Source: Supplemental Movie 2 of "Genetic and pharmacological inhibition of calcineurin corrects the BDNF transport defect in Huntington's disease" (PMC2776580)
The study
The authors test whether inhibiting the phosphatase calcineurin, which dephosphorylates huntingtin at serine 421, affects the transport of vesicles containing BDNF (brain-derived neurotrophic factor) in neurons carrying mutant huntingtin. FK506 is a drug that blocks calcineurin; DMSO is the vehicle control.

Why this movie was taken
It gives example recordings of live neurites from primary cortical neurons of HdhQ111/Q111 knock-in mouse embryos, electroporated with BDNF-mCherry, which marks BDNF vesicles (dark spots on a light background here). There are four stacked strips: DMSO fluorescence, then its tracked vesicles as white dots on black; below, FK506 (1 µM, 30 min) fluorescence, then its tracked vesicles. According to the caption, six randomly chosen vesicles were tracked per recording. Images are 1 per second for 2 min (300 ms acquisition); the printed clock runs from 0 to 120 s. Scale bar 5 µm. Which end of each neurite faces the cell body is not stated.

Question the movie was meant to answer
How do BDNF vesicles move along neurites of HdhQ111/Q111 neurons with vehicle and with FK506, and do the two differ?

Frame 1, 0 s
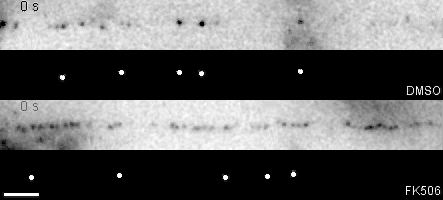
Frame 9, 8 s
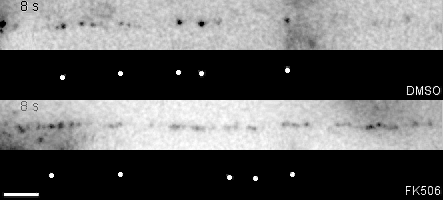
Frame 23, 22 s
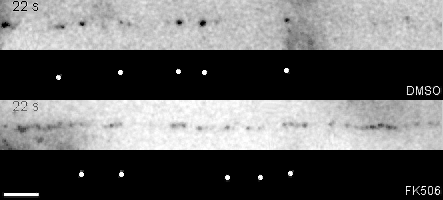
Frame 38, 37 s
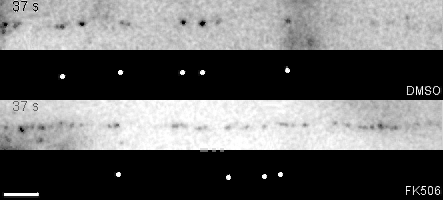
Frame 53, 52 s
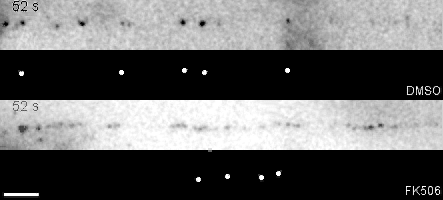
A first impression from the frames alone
A DMSO vesicle runs about 6 µm, stays away for nearly a minute, then returns to park at the place it left. Seen: the vesicle sits at one site for about 43 s and runs to the end cluster by about 51 s. It leaves after 77 s, pauses around 94-99 s, then moves about 1 µm more and stops by 102-106 s. Its final position matches its start to within a few tenths of a micrometre, including the small sideways offset from the neurite axis. It then stays there while still visible. A fainter partner had remained near this site. The notes record that most of the haul was undone, but not that the start point was regained. Inference: the site may be a real docking spot, such as a local tether, a microtubule end or a presynaptic site, that captures cargo again. Net delivery is then zero despite normal motor speed, so mutant huntingtin could impair delivery through recapture as well as through weak motor engagement. One vesicle returning could be chance, since it may simply have stopped beside a parked neighbour.

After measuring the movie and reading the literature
BDNF vesicle leaves, then returns near its start
In one Huntington's disease mouse neurite, one bright BDNF-carrying packet travelled about 6.6 µm, waited elsewhere, and came back to within about 0.3 µm of where it began; the same kind of return was already published for BDNF in neurons without the Huntington mutation.

What could not be tested comes first: no marker shows what holds the vesicle, no wild-type movie exists, and two minutes of one neurite cannot show whether stops are reused.

What is seen: one of five rebuilt tracks in the vehicle-treated HdhQ111 neurite goes out and comes back. The vesicle lingers for 43 s beside a fainter parked one, switching between positions about 0.7 µm apart. It runs left at about 1-1.7 µm/s, spends about 50-77 s at other stops, travels back more slowly and parks from about 102 s to the end. The excursion is about 6.6 µm; the final position is 0.30 µm from the first and about 0.1 µm from where it sat just before leaving, while a fixed reference barely moves. Home is a zone about 0.8 µm wide. The sideways match adds nothing, since the vesicle has that offset while moving there.

It is probably one vesicle: its isolated signal agrees on both legs. But at 63-73 s it merges with a punctum that had become about as bright, so exchange is not excluded.

Is the site special? Both legs also stop at x about 52, within about 0.1 µm. The dwell profiles first looked aligned (r=0.77, best of 37 shifts), but that fails with wider smoothing (rank 7 of 28) and with the parked period removed (r=0.07, rank 13 of 37). A stop this near home would occur by chance about 7-9% of the time. Crowding by the parked partner, about 4 px away, is equally possible: 4 of 6 other stops were at brighter-than-usual places, 2 were not.

A smaller return occurs in the other movie's DMSO half. Automated linking finds short returns in all four tracked strips, FK506 included (1/5, 2/8, 4/7, 4/10; upper counts, because links cross). That speaks against a vehicle-only or disease-only effect.

The source paper plots this excursion in Figure 3D but, in the passages read, discusses only velocity and pausing. The behaviour is in print: BDNF-GFP puncta in cortical dendrites went out and came back 'to the original point' (PMC1180452), and presynaptic transport vesicles return repeatedly to pause sites (PMC3103415), without mutant huntingtin.

Conclusion: a true observation of a known behaviour. Recapture as an HD delivery defect is conjecture; testing it needs many long tracks in both genotypes against randomised stop positions.

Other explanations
1. Chance stop after reversal: a uniform stop between x=20 and 82 would fall within 2.1 px of the first position about 7% of the time, or in the pre-departure zone about 9%; the event was chosen after viewing. Not rejected; about 0.4 as the reason it stopped there.

2. Crowding by the parked partner (x=56.55): pauses about 4.3 px to one side on both legs, parks about 4.1 px to the other. Other DMSO stops: prior signal was high at x=82, 129 (twice) and moderately at 286 (94th, 86th, 89th, 78th percentile), but not at 38 and 140 (1st, 52nd). So 4 of 6 were at brighter-than-usual places; no firm test. About 0.3.

3. Identity exchange at 63-73 s: similar punctum present; brightness in and out agrees. About 0.2.

4. Drift, splice or tracking artefact: steady references and the raw kymograph argue against. Below 0.03.

5. HD-specific recapture: for, slow paused transport in the paper; against, precedents without the mutation and returns also in FK506 strips, e.g. main FK506 x=266 to 251 to 264 in 35 s (seen). About 0.04.

(Rivals 1, 2 and 5 concern cause and can overlap with the best explanation.)

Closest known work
Nearest: PMC1180452 (Adachi 2005; opened, passages read). BDNF-GFP in cultured cortical neurons; some dendritic puncta 'suddenly moved in the distal direction and then moved back to the original point' (their Fig. 3C, punctum a); 64% of dendritic puncta stayed or fluttered. Same: cargo, cell type, return to origin. Differs: no HD mutation; neurite identified as dendrite.

PMC3103415 (2011; opened, passages read): single PTVs pause repeatedly at the same site, several vesicles share sites, meeting another vesicle raises pausing. Differs: cargo, longer imaging.

PMC7873188 (opened, passages read): synaptic vesicle precursors pause, and sometimes reverse, at microtubule ends; sites with stalled vesicles were excluded because these may cause pausing. Differs: cargo, many tracks.

PMC6674732 (Sabo 2006): attempted, not in the open collection.

PMC2776580 (source, opened): same recording plotted in Fig. 3D.

Left as new: only that one such return is in an HdhQ111 neurite, with one intermediate stop used on both legs.

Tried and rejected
Drift or splice: rejected. Sideways offset as extra proof: rejected. Shared dwell pattern as evidence: weakened, as it fails under other smoothing and ranges. 'Stops always at occupied sites': rejected, 4 of 6. 'Absent with FK506': rejected. 'Runs to the end cluster': inaccurate, it stops about 1.7-2.3 µm short. My tracker jumped to the x about 16 punctum at 64 s; checked with two-spot fits. First script failed on a missing module. Two searches for huntingtin with BDNF reversals or recapture listed no direct report of it.

